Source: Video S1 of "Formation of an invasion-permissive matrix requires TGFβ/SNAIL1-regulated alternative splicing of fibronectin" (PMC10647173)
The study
The authors ask how fibronectin isoforms with or without the extra domain A (EDA), made by fibroblasts, affect the extracellular matrix and the behaviour of tumour cells. Fibroblasts lay down three-dimensional matrices, the fibroblasts are removed, and tumour cells are seeded on what remains and filmed.

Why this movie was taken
It shows EpRas cells (Ras-transformed EpH4 breast epithelial tumour cells, which grow as colonies) plated on plain glass coverslips, with no fibroblast-derived matrix. Two companion movies show the same cells on matrices from fibroblasts making only EDA-lacking or only EDA-containing fibronectin. Recording began 24 h after plating and ran overnight, one image every 15 min; the file has 61 frames. Single panel, greyscale; no fluorescent marker is mentioned, and the image looks like phase contrast (the paper does not state this for the movie). No clock or scale bar is visible in the frames supplied.

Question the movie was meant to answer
How do EpRas cells and their colonies behave over time on bare glass, in shape, cell arrangement and position?

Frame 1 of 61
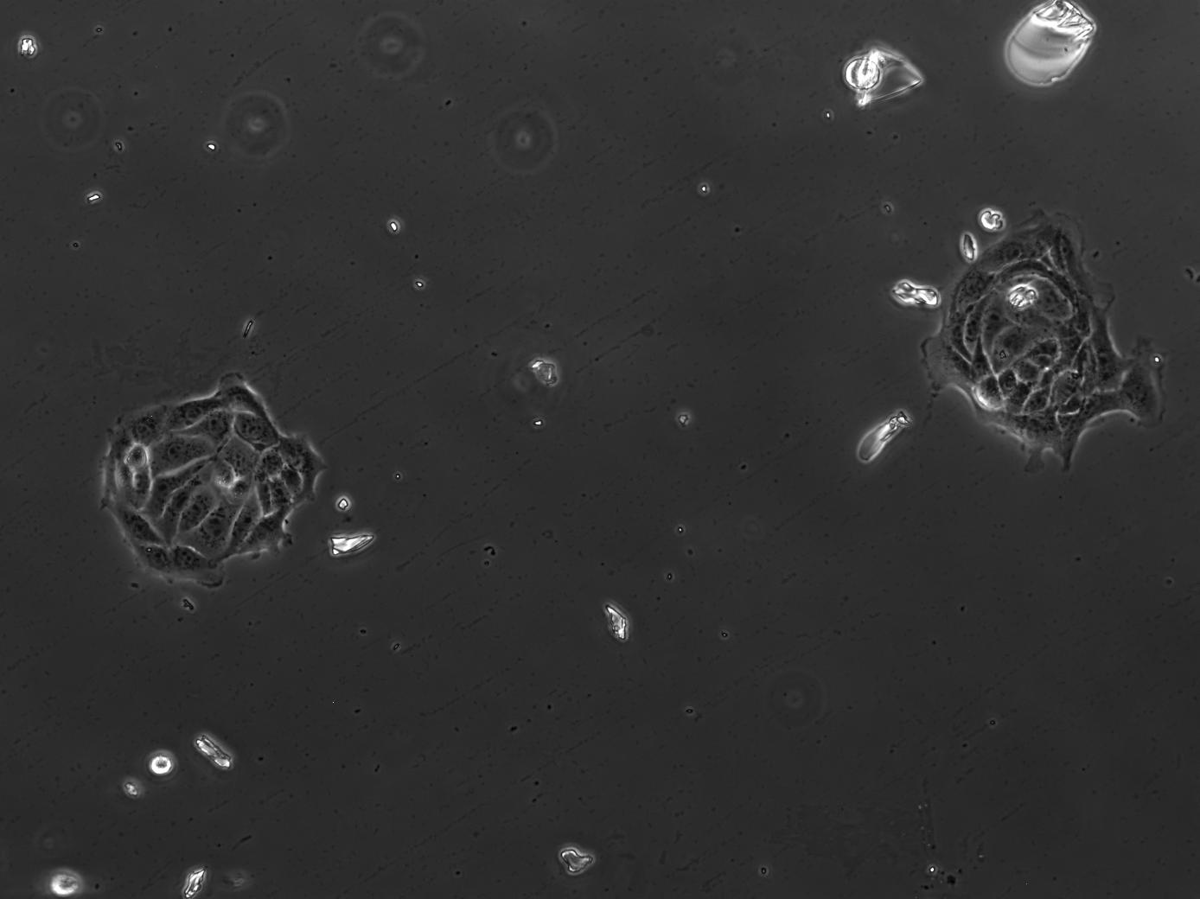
EpRas cells behave here as small epithelial societies: each cell grips its neighbours through junctions and the substrate through integrins, and the colony's shape reflects the balance between the two. In other work, Ras-transformed EpH4 cells still express E-cadherin, though less than the parental line, and undergo epithelial-mesenchymal transition when given TGF-β [PMC5430828]. On glass they have no fibroblast matrix to pull on, so their integrins probably hold serum proteins adsorbed to the coverslip and whatever matrix the cells secrete. This movie therefore gives the baseline against which fibronectin with or without EDA can be judged: do colonies stay cohesive, rearrange inside, spread or travel?

A day after plating, the cells have formed two separate, cohesive islands, with bare glass between them. In one, closely apposed polygonal and elongated cells fill a compact, rounded sheet with only short marginal protrusions. Two tight groups of small, bright-edged cells within it, one near the rim and one at the centre, could be daughters still thick after division. The other island is less regular: small cells crowd its interior, longer cells curve around them, and rim cells form thin, broad lamellae, one of them extending well to one side. The smooth concave edges between these protrusions suggest contractile tension, probably from actomyosin. The scattered refractile bodies may be dead or poorly attached cells, or debris. One frame cannot show whether either colony is moving.

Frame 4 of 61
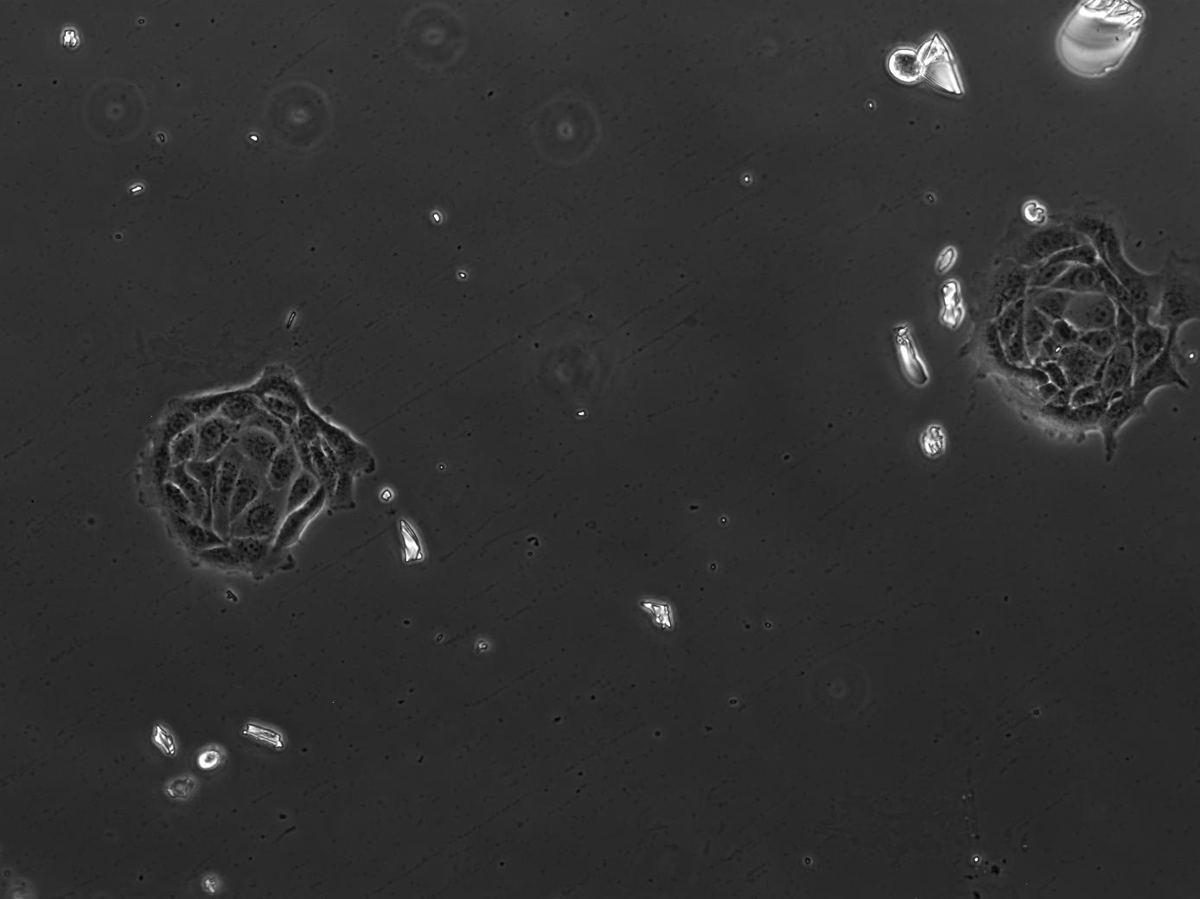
Both colonies turn inside while staying anchored: over 45 min their interior cells sweep counterclockwise as a group, but neither island travels, since the apparent shift of both matches that of marks fixed to the glass. Collective rotation of this kind also occurs in unconfined T84 epithelial colonies [PMC9943890]; it needs cells that polarise with their neighbours and junctions that hold while cells crawl.

In the rounded colony, the bright central pair flattens within 15 min into two adjoining nucleated cells, as freshly divided daughters would, and is carried round with the cells beside it. The diagonal elongated cells swing more upright as the interior turns by roughly 15°, whereas the rim hardly turns. Rim cells form long, taut edges running to a pointed corner, consistent with actomyosin tension between adhesions, so a mobile core probably shears past a better-anchored margin.

In the irregular colony, the innermost cells turn the same way by roughly 25°, while the broad side lamella repositions along the flank and the lower spike holds its place. The refractile body over the interior slides across the rim and onto bare glass, so it was loose material rather than a cell of the epithelium.

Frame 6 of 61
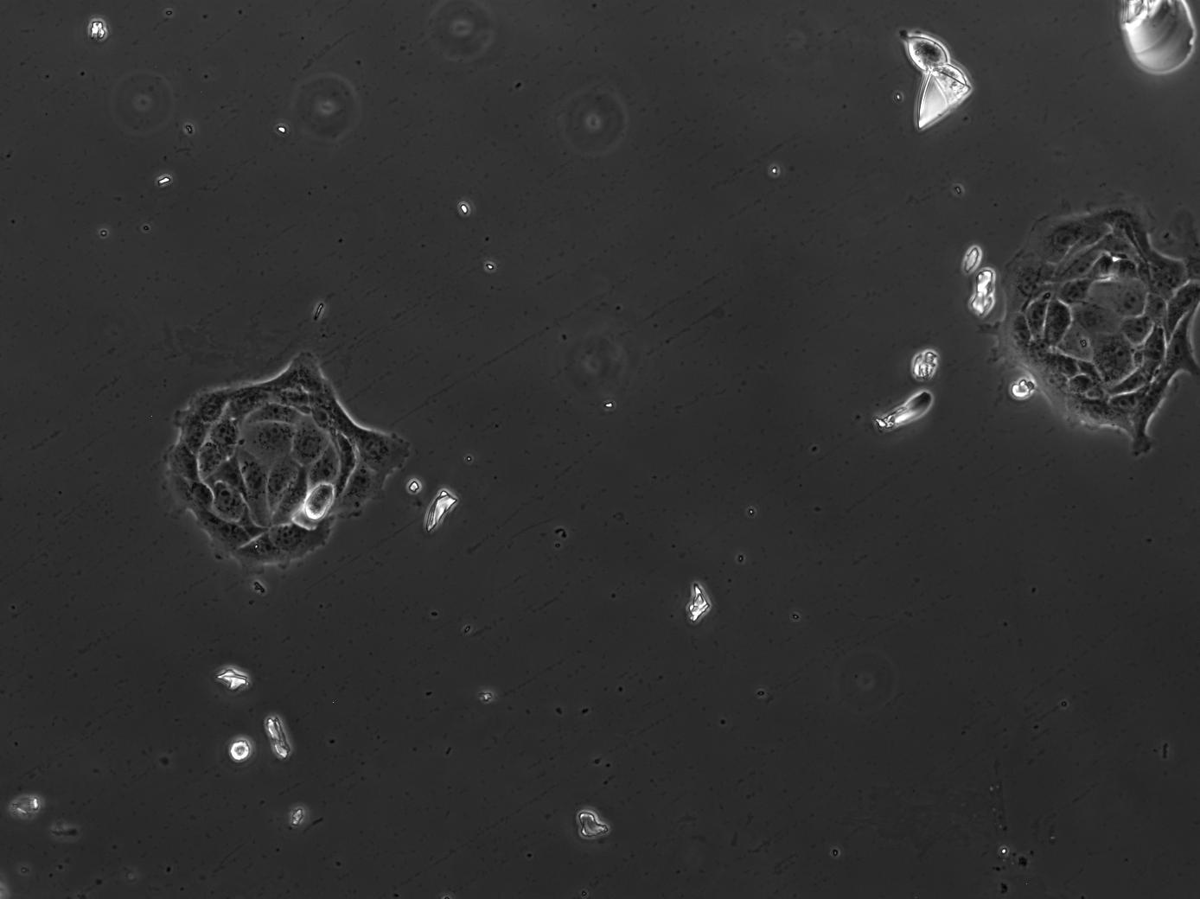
An EpRas cell at the lower flank of the rounded colony is probably entering mitosis while the interior beside it keeps rotating, so division and collective movement run together in one cohesive sheet. The long, flat cell first thickens into a refractile spindle, then shortens into a bright, rounded body within 30 min. Mitotic rounding needs weakened substrate adhesion, a contractile cortex and raised internal pressure. The cell's progression in place argues against a loose body landing there, but early death or extrusion remains possible until daughters appear.

The interior turns counterclockwise by another 15 to 25° in this half hour, carrying the two re-spread central cells around, while the rim turns only a few degrees. Nearby, the rim draws into a deeper concave arc between two pointed corners, consistent with tension borne by anchored marginal cells.

In the irregular colony, broad, flat cells now occupy more of the centre, while a cell above them thickens and brightens. Its interior still turns the same way, but more slowly than before. The lower spike stays attached, and neither colony has travelled relative to the glass.

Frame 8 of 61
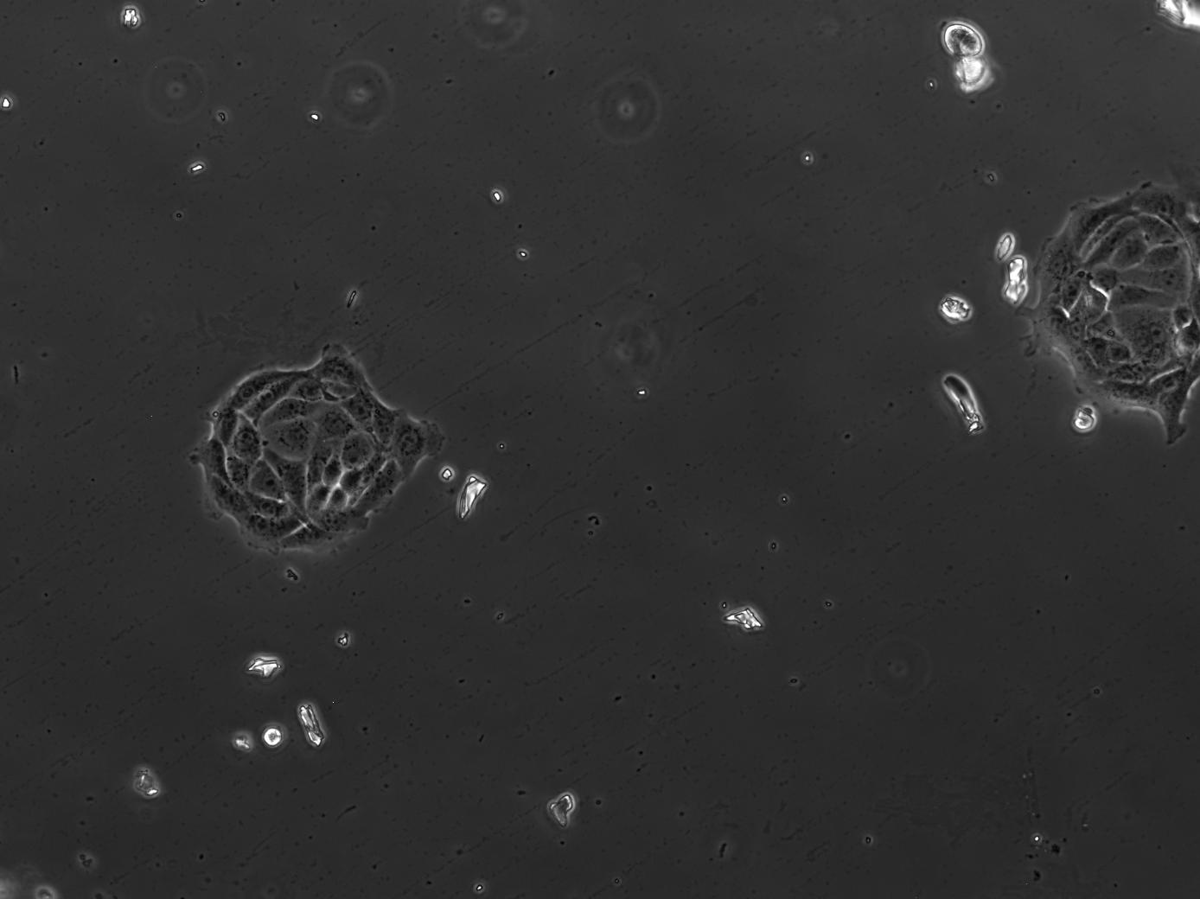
The suspected mitotic cell in the rounded colony has given way to a tight cluster of small, bright-edged cells, as expected if it divided and its daughters are re-adhering while still thick. The bright body had already collapsed into an irregular patch after 15 min, but no cleavage furrow was caught, and the cluster holds about four small profiles, so I cannot assign a daughter pair. Loss of an overlying rounded cell remains possible.

The interior keeps turning counterclockwise, by about 10 to 20° in 30 min, so cells arrive and leave beside the cluster as it settles. The same colony has filled much of its deep concave margin: cells now sit behind a straighter edge, and a cell body occupies the side corner, while both corners hold their places on the glass. Marginal cells are probably spreading between existing anchor points, so the tension-bearing arc was temporary.

In the irregular colony, the thickened cell above the centre is replaced within 15 min by two smaller cells side by side, and two bright-edged bodies appear beside the far flank; both look like divisions, though neither furrow was seen. Its inner rotation has almost stopped. The lower spike stays anchored, and neither colony has migrated.

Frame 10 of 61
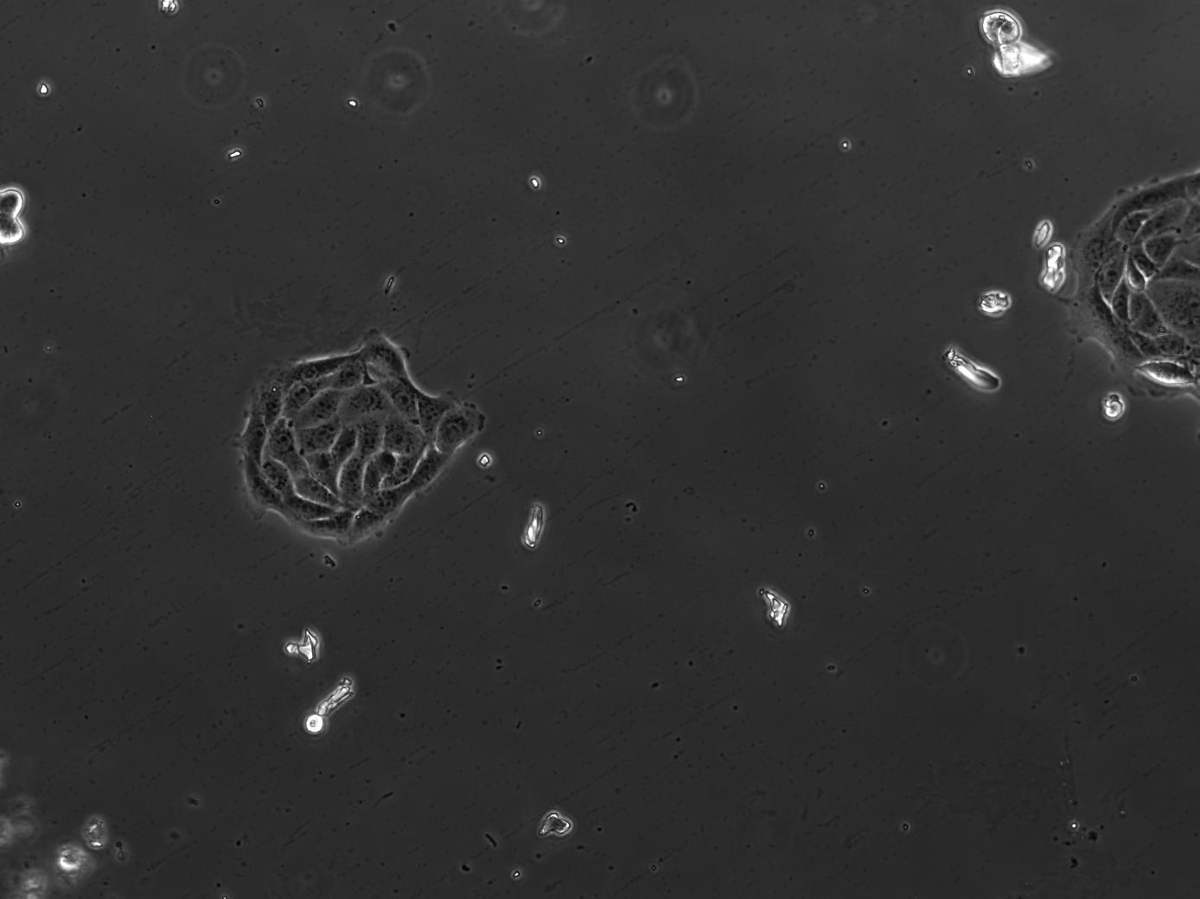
The rounded colony's tight cluster has relaxed back into the sheet, as expected of recently divided cells that re-adhere and flatten, though I still cannot assign a daughter pair. Within 15 min the bright borders fade, and the small cells then lengthen into curved profiles that fan out from the lower rim. Their shared curvature fits the slow counterclockwise turn still under way inside, now only about 5 to 15° in 30 min, with their outer ends lagging at the better-anchored rim. Local crowding after division could be what slows it, but that is a guess. The lower flank straightens as the opposite rim draws in slightly, while the pointed corners largely hold, so the colony redistributes its area without travelling relative to the glass.

In the irregular colony, a long cell at the lower rim abruptly thickens into a refractile spindle during the last 15 min. This resembles the shape that preceded rounding in the other colony, so mitotic entry is possible, but simple retraction would look similar. Inner-flank cells lengthen upright beside the broad central cells. Stage drift has carried the lower spike out of view, so its anchorage can no longer be judged.

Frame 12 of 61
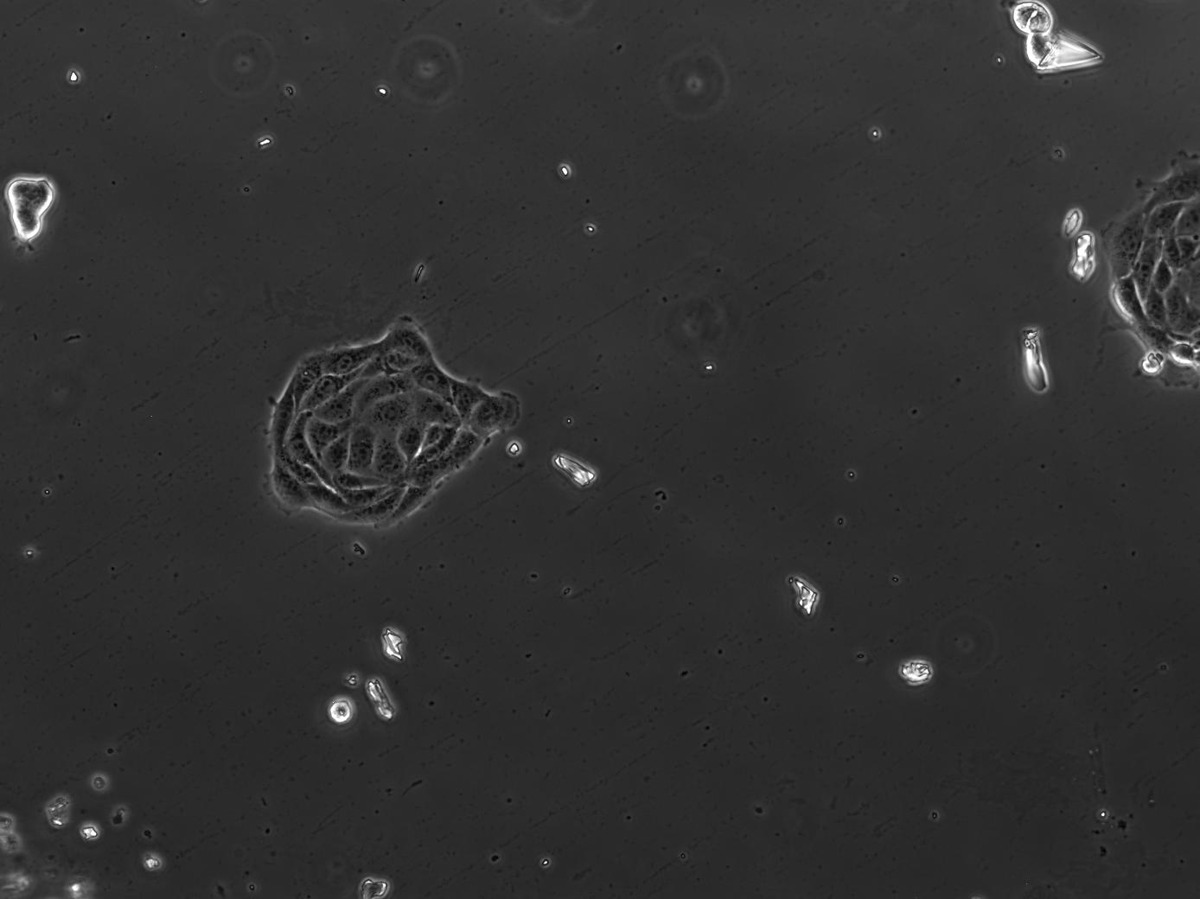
The rounded colony is reorganising into a more concentric epithelium as its rotation picks up again: over 30 min the core turns counterclockwise by about 15° at a third of the radius, and more at the centre, while the rim barely turns. Cells that fanned up from the lower rim have become more polygonal inside, and long, thin cells now curve along the lower margin. That pattern is what shear between a turning core and an anchored rim would produce, though tension along the free edge could add to it. The two corners still hold on the glass, so the colony has not travelled.

In the irregular colony, the lower-rim spindle shortens into a bright, compact body within 15 min, strengthening the case for mitotic rounding, although retraction or death remains possible. It is then smaller beside another bright profile, but the field edge prevents any call of division. The broad lamella on the nearby flank largely withdraws as a marginal cell thickens into a bright crescent. Meanwhile, the upper rim pushes out a ragged protrusion. Adhesion is probably turning over locally, exchanging spread area around the margin.

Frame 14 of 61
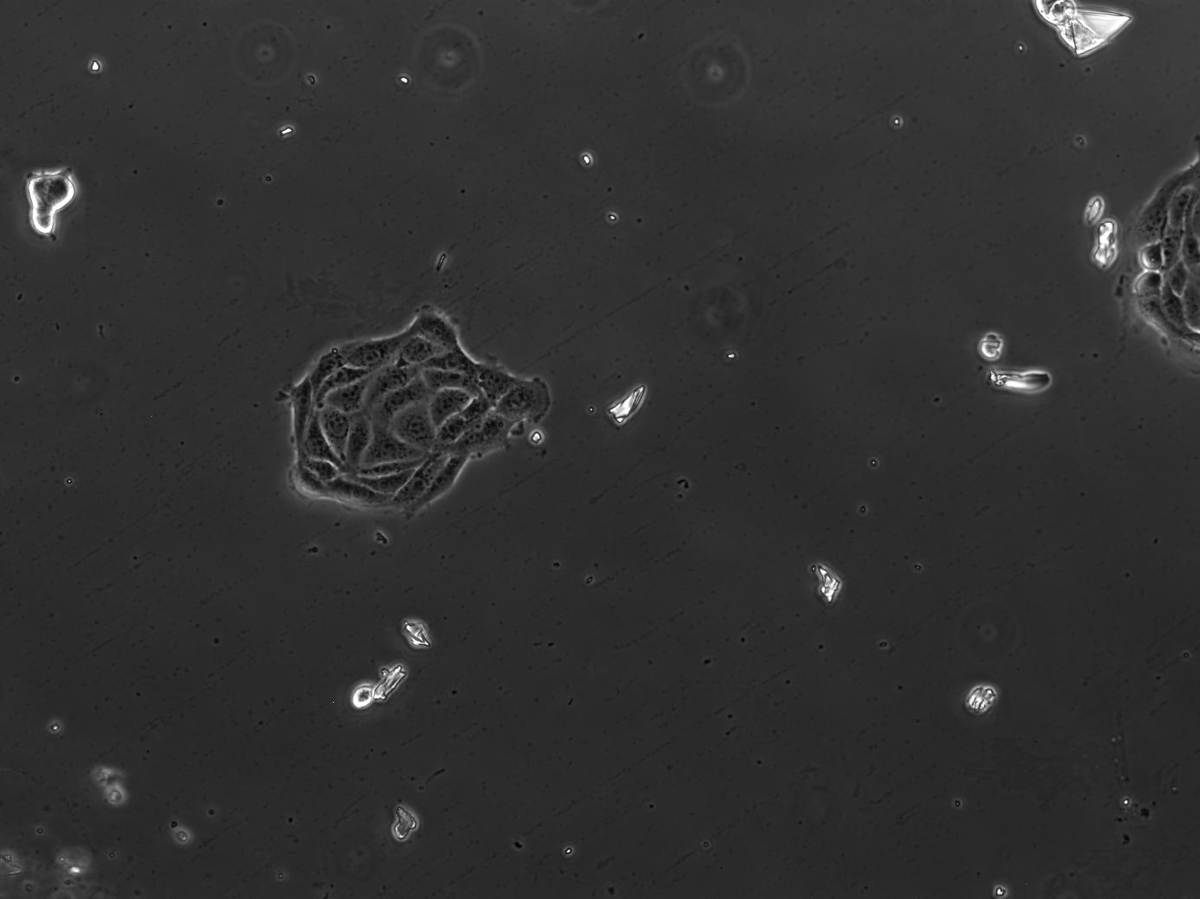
An EpRas cell on the irregular colony's near flank has almost certainly divided, the clearest evidence so far that these colonies proliferate on glass while staying cohesive. The marginal cell seen earlier as a bright crescent shortens and thickens into an upright oval, then 15 min later two small, bright-edged cells sit in its place, side by side along the margin. The crescent was therefore probably mitotic rounding, not just lamella retraction. Both presumptive daughters remain in the rim, so the division adds cells along the edge without shedding one.

The small bright body by the lower rim instead drifts off across the glass, so it was loose or shed material and should not count towards the division suspected there.

In the rounded colony, the core keeps turning counterclockwise, by about 20 to 30° in 30 min, so interior cells slide past rim cells that turn only a degree or two. The side corner swells outward while a notch opens beneath it, and the upper corner holds. Marginal cells are probably extending and contracting locally on their own adhesions, since the colony as a whole has not travelled.

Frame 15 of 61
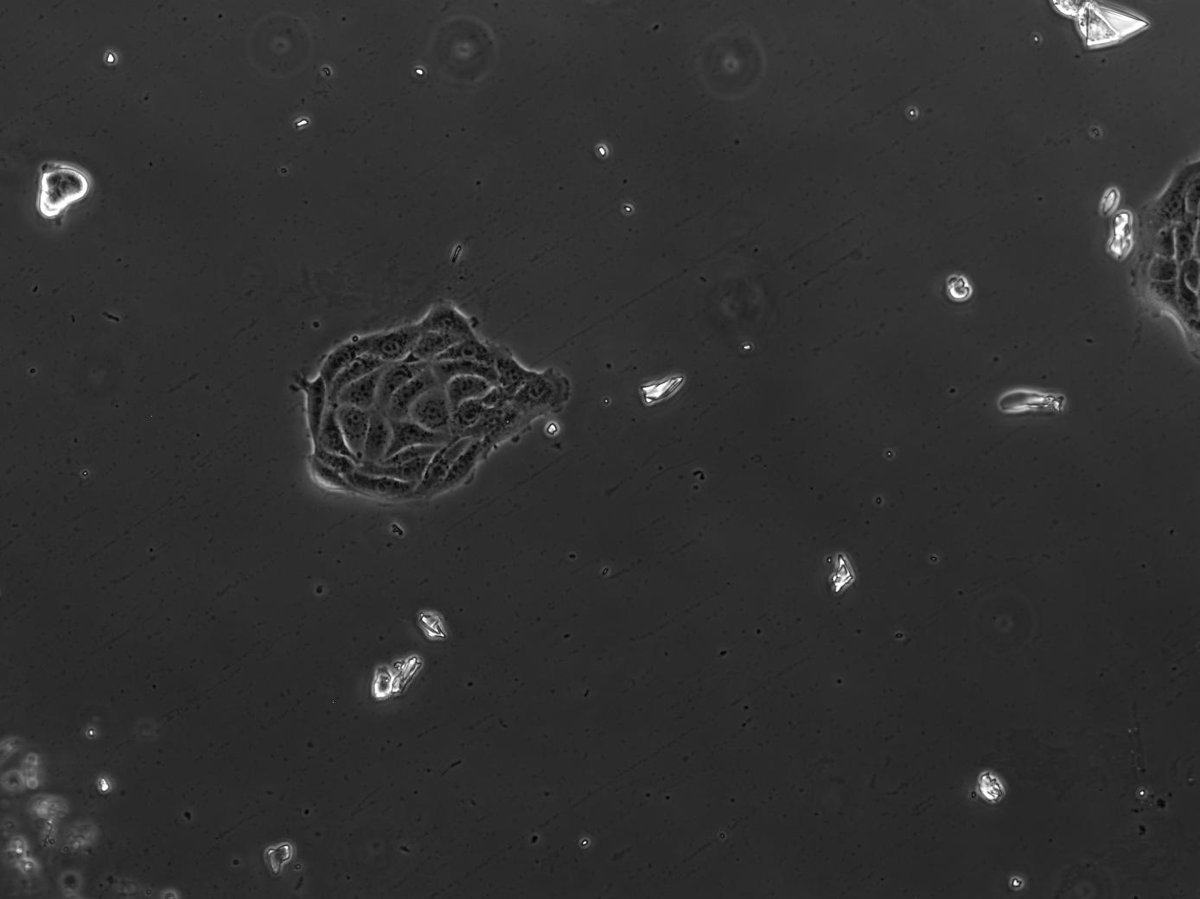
The irregular colony's two presumptive daughters have re-spread within 15 min: where two thick, bright-edged cells bulged from the flank, low-contrast polygonal cells now sit side by side behind a thin marginal lamella. This strengthens the case for division and argues against a dying pair. The daughters have probably rebuilt substrate adhesions and relaxed their cortical tension while staying joined to their neighbours.

The rounded colony's core turns counterclockwise by about 10° in the same 15 min. A central cell with a clear nucleus stays put because it lies near the axis, while its curved neighbours move around it. The rim meanwhile trades spread area instead of turning. A pointed tip on its lower margin, made by two elongated cells, has drawn in, leaving a smoother edge. The notch below the side corner has mostly filled, while the corner juts out slightly more as a narrow-necked lobe.

Measured against marks on the glass, neither colony has travelled. The refractile bodies turning and sliding between them are loose material, not migrating cells.

